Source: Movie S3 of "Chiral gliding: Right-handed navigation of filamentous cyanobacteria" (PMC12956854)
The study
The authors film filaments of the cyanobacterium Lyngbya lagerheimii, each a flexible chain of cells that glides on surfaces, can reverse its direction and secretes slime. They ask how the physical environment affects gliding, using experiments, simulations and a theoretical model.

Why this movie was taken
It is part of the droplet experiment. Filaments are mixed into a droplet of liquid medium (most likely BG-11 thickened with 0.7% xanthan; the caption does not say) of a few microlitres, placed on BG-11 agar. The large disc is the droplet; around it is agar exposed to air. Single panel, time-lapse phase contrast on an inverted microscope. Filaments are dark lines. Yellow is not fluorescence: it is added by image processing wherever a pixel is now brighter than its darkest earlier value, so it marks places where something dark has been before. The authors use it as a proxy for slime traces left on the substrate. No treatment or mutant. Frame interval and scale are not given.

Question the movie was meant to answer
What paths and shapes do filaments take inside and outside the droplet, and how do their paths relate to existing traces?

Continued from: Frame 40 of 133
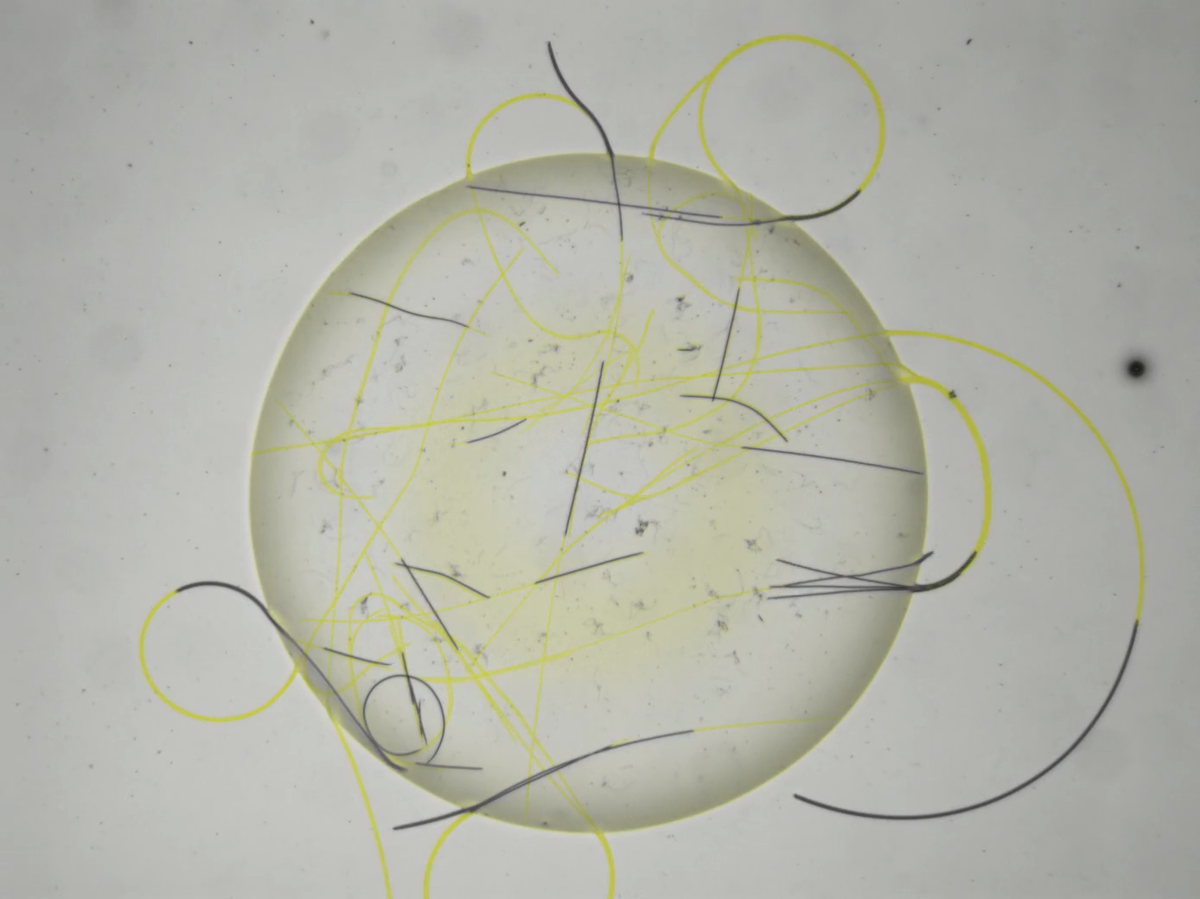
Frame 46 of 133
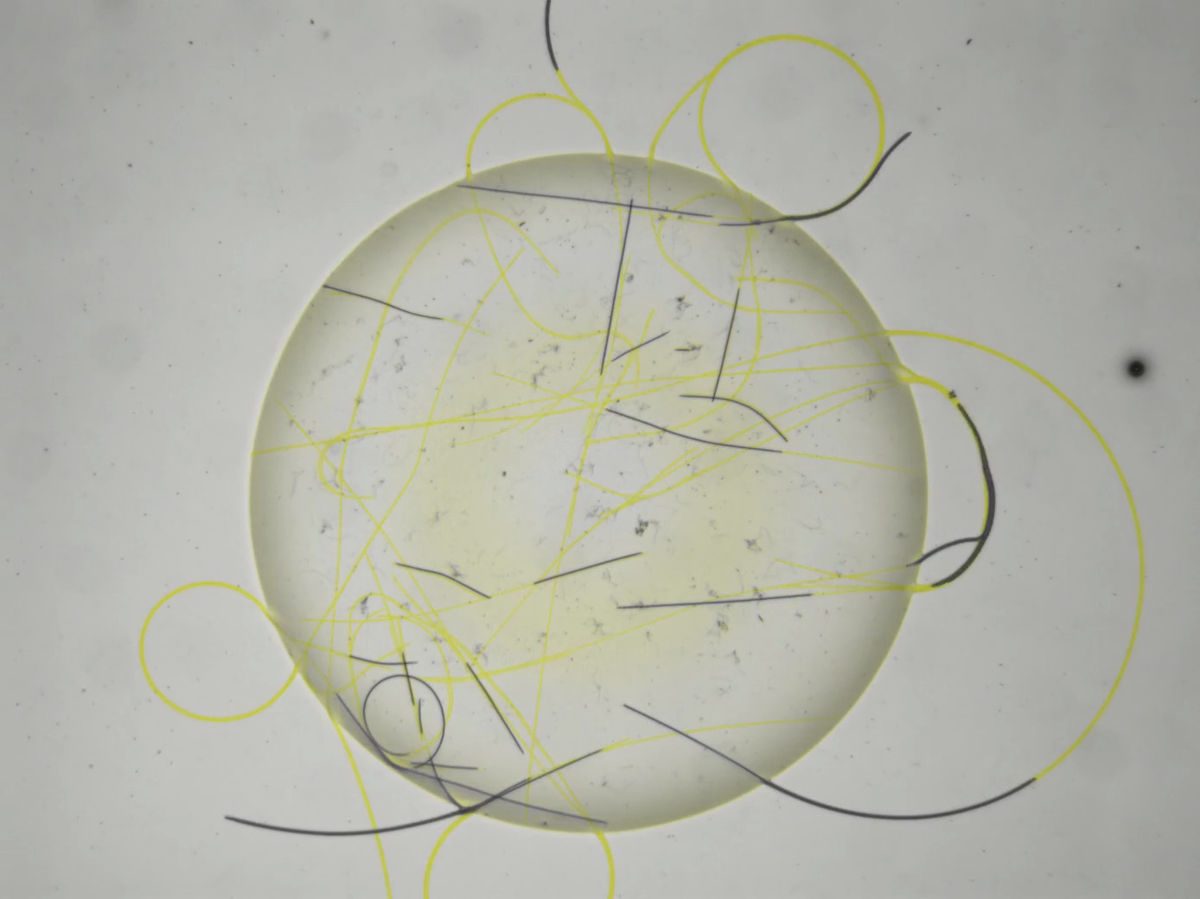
Traces can also win over handed steering. Most of the right-hand bundle reverses in the droplet and backs out along its thick former path, turning anticlockwise with only slight outward departures. The neighbour that had poked out first bends clockwise, then joins the strand's flank. Several earlier passages probably left more slime or a wetter path, and capillary attraction may hold the bundle there; these frames cannot separate the two. One former bundle member continues inward, so the filaments reverse independently.

The filament at the upper right shows the other outcome: after reversing, it retraces its circle briefly, then peels off clockwise onto fresh agar. Two filaments had followed that circle one after the other, so two passages are not enough to hold it. The circle is tighter than the bundle's loop, and it backs out alone, so curvature or the lack of neighbouring bodies may matter.

The edge still sorts filaments: one at the right margin pauses and reverses without emerging, while the longest re-enters freely and straightens. The filament returning at lower left is probably deflected along the inside of the margin.

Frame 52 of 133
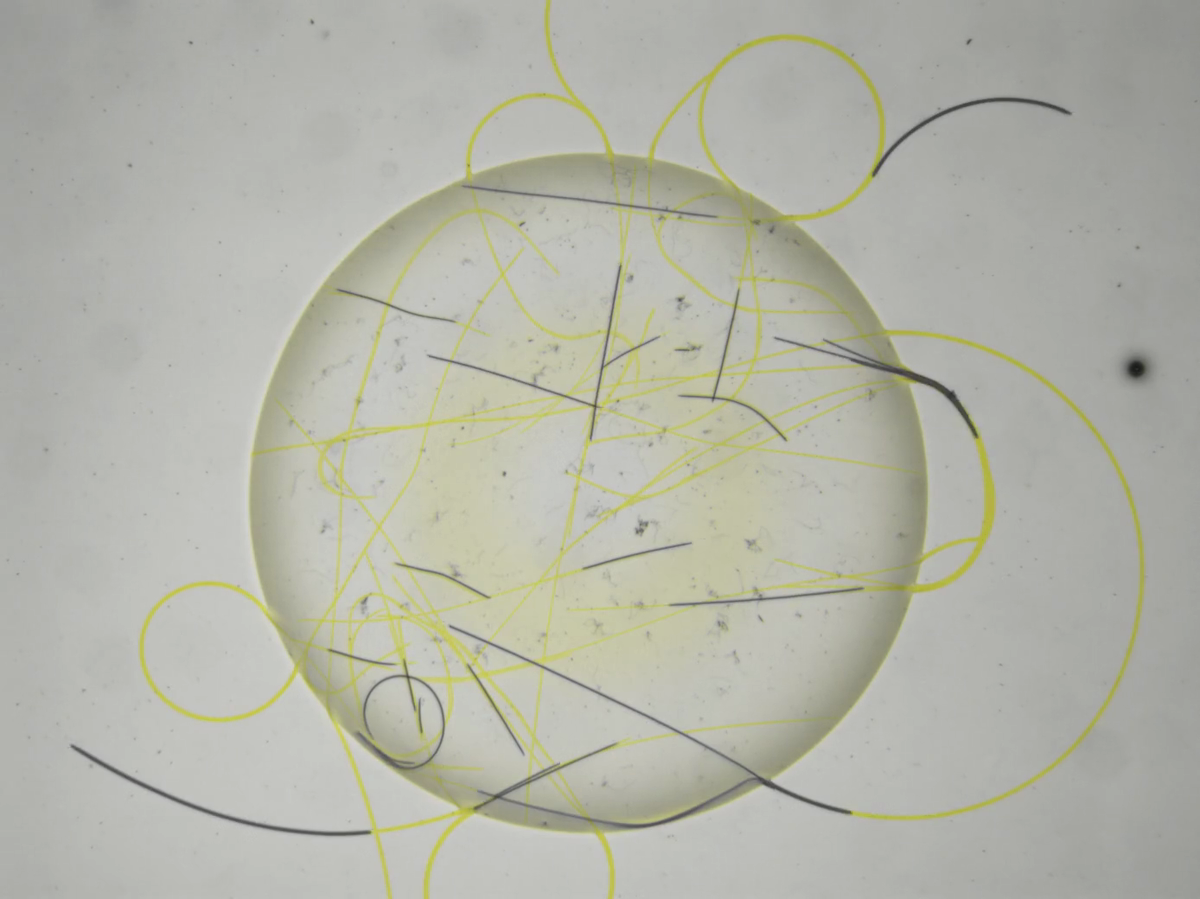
The right-hand bundle follows its old path around nearly the whole loop, against the handed bias, and re-enters the droplet at the original exit. There its tips splay again while the bodies outside stay together. Seeing this at a second crossing strengthens capillary attraction as the binding force, although it does not show whether slime or the wetted path steers the bundle. The former member that went inward also reverses and heads back toward its entry point. In contrast, single filaments at the upper right and lower left leave the droplet completely and keep bending clockwise over fresh agar.

The contact line can also act as a guide: the filament deflected along the inside of the lower margin follows it anticlockwise without slowing visibly, until its tip meets the longest filament's crossing point. Its shallow approach probably directs too little thrust outward to break through. A filament reaching the upper margin steeply instead pauses and reverses; an internally timed reversal could look the same.

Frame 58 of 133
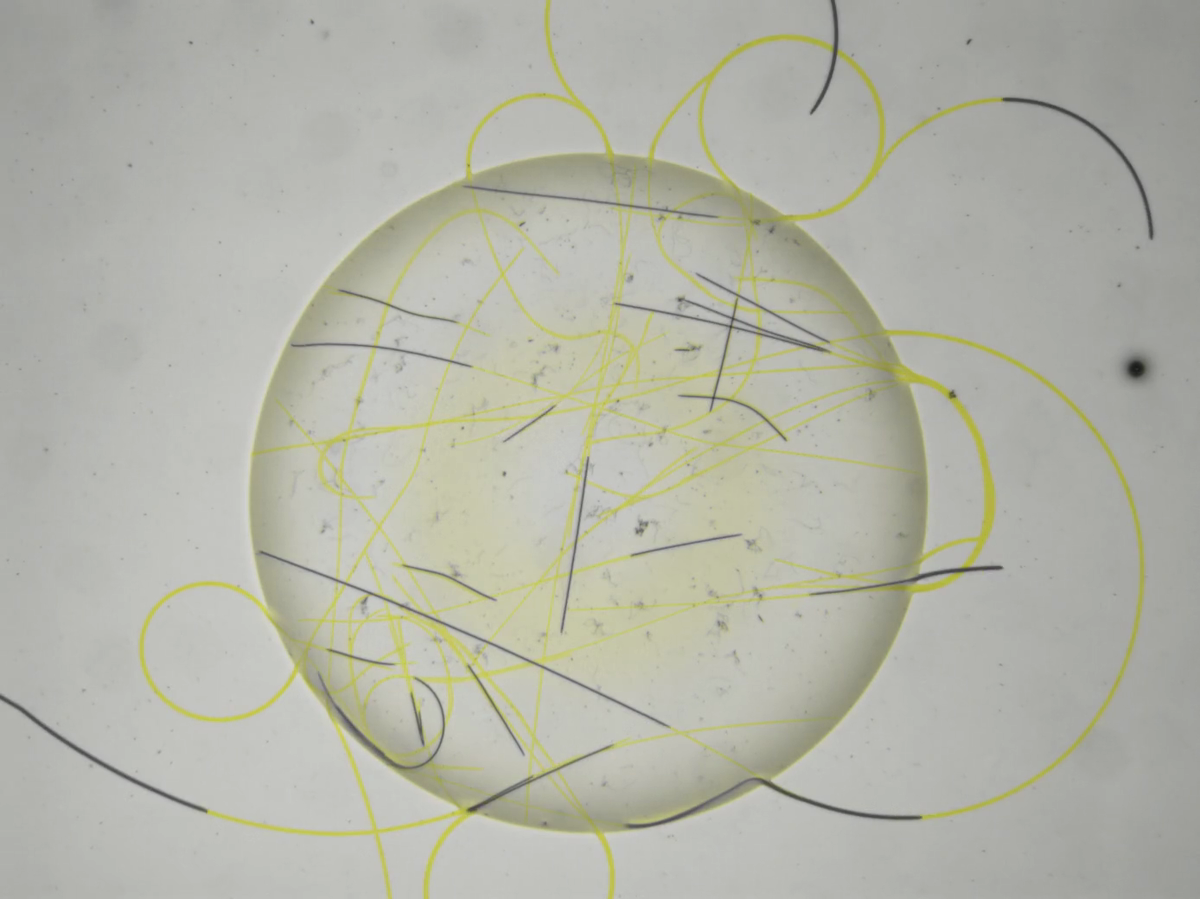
A filament already crossing the contact line can apparently open it for another. As the longest filament draws its rear into the droplet, the filament guided along the lower margin slips out beside it, turning sharply onto the trace just left behind. Their overlapping bodies probably bridge the edge with water, sparing the second filament the usual entry cost. Its outer part bends slightly anticlockwise with that trace, so even a single-passage trace can guide briefly.

Conversely, the former bundle member slows at the right margin, exits, then crosses the thick bundle trace and bends slightly clockwise onto fresh agar. Repeated passages therefore do not guarantee guidance; bundling itself or exit angle may matter too. A filament arriving from above also cuts across an old circle while bending clockwise.

The bundle has fully re-entered and fanned into separate straight filaments, supporting capillary binding. At lower left, the tight circle unwinds as its filament backs out along the inner margin.

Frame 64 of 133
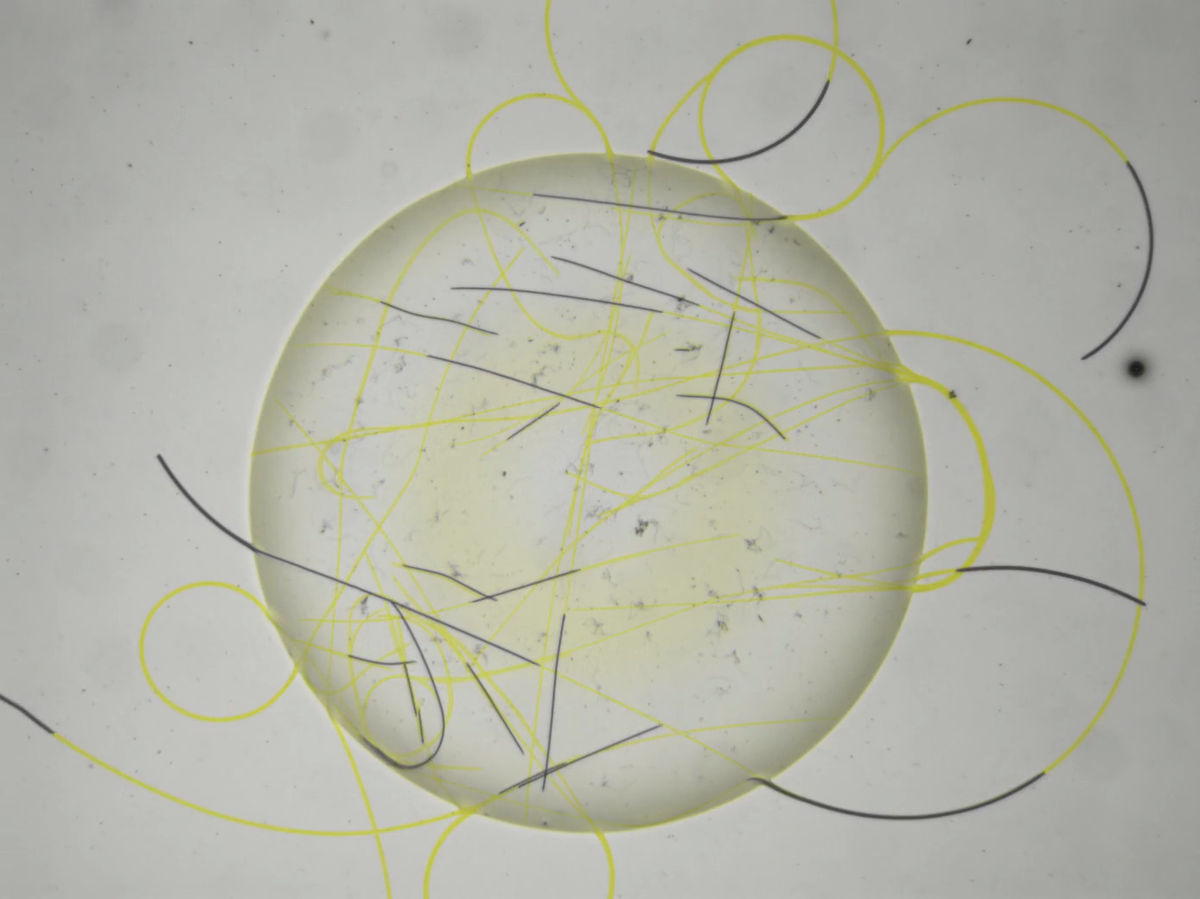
Crossing the contact line may depend on length. The longest filament pushes out through the left margin at steady speed, then bends clockwise on fresh agar. Two shorter filaments touching the margin nearby pause, reverse and glide back inward along their tracks, one reaching its former entry point at the upper right edge. If every cell adds thrust while surface tension mainly loads the tip, longer chains should break out more easily, although earlier stalls show that angle and timing also matter.

The filament that slipped out at the lower margin is now fully on the agar and still follows the longest filament's trace, against the handed bias. One earlier passage can therefore guide over a whole body length; this arc is wide, about three quarters of the droplet's radius, and following it probably costs little turning. At the upper right, another filament instead cuts across old circles while curving clockwise to the edge.

Of the former bundle, two members glide inward while the third nearly stalls, confirming independent control. The former member outside bends clockwise and just touches the longest filament's trace.

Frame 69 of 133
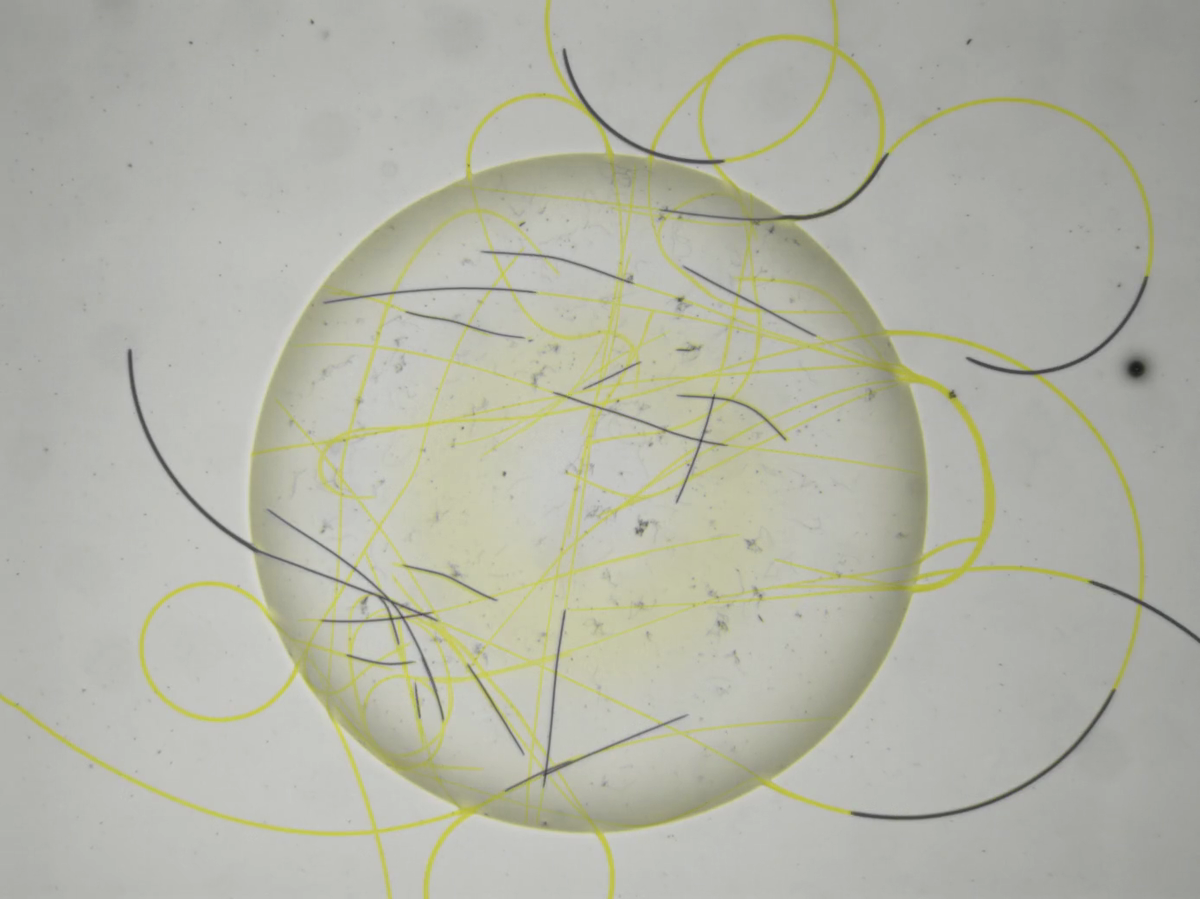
Whether a trace captures a filament now seems to depend on how the filament meets it. Two filaments that leave the droplet aligned with a trace follow it anticlockwise, against the handed bias: the one below the droplet stays on the longest filament's arc, and the one at the upper right re-emerges through its earlier entry point and backs along the shared arc to a fork. Two others meet traces at steep angles outside the right margin and cross with no visible deflection, still bending clockwise. Guidance, from slime or wetting, may suit only directions the stiff chain already nearly has.

The upper-right exit proceeds steadily without stalling, which weakens my idea that length decides crossing; a previously used exit may offset it. Another filament skims outside the upper margin and turns away clockwise without entering, so the droplet does not automatically draw in nearby filaments. Inside, the looped filament at lower left pulls out of its tight bend as it glides inward, then turns toward the left margin.

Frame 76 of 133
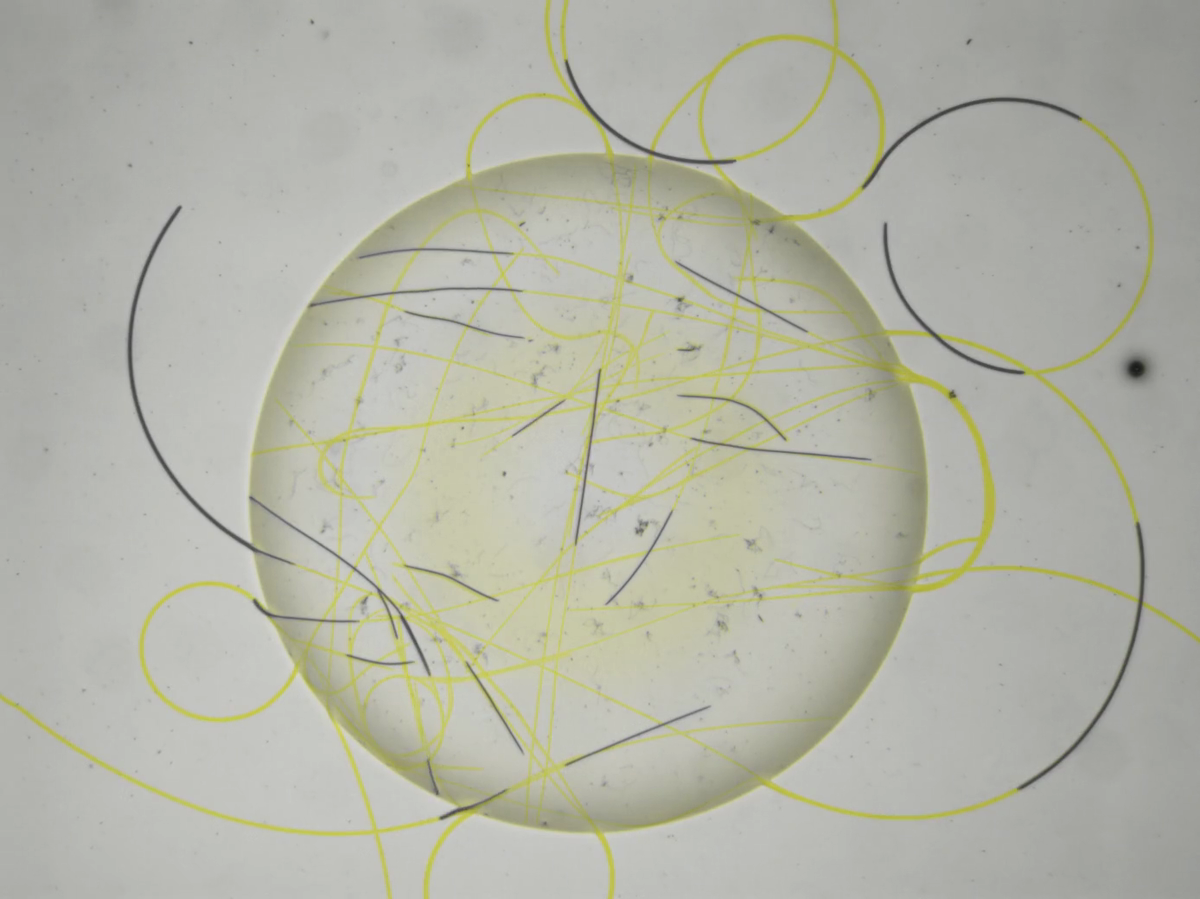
Handed steering and trace guidance can act together. At the upper-right fork, the outgoing filament leaves its anticlockwise arc and takes its predecessor's clockwise path, its body briefly S-shaped as each part follows the same switch. It then stays on that trace as its rear clears the droplet. Meanwhile the predecessor approaches the margin but curls away clockwise, nearly closing its circle.

Guidance against the bias also persists: the filament at lower right keeps to the longest filament's anticlockwise arc, crossing a newer trace without deflecting. The filament above the droplet advances out of view, then backs along its own arc. It has therefore reversed away from the droplet edge, although an encounter beyond the field cannot be excluded.

Two short filaments slowly push tips out, one through the used lower exit, the other bending clockwise at the left margin. Length therefore does not decide crossing, as I had suggested. The looped filament, much longer, reaches the left margin and nearly stalls.

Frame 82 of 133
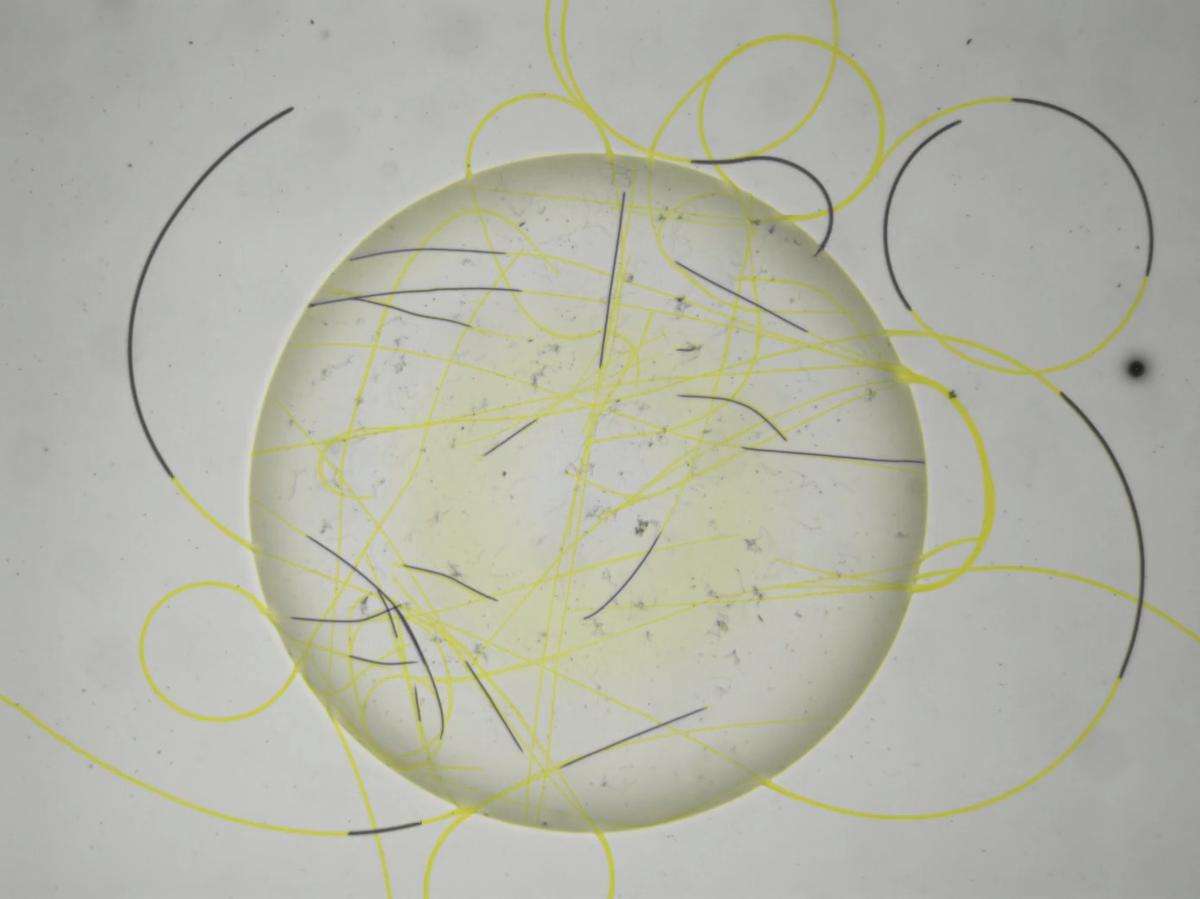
Curvature outside the droplet is set as the tip advances, so one body can hold bends of both signs. The filament above the droplet backs a little further along its own anticlockwise arc, then leaves it and curls tightly clockwise over fresh agar, crossing old traces until its tip touches the margin. Handed steering wins there, whereas the lower-right filament still follows its anticlockwise trace. At the upper right, two filaments circle clockwise one behind the other: the follower keeps to its predecessor's trace, where trace and bias agree, while the predecessor is still closing its circle over fresh agar.

Getting a tip out does not commit a filament to leaving. The short one at the left margin holds its tip outside, then withdraws, so only its counterpart at the lower exit supports my claim about length. That one clears the edge and follows an existing trace, perhaps helped by the used exit. The much longer looped filament also reverses inward from the left margin, while another stalls at the right edge. The longest filament, now fully outside, keeps arcing clockwise.

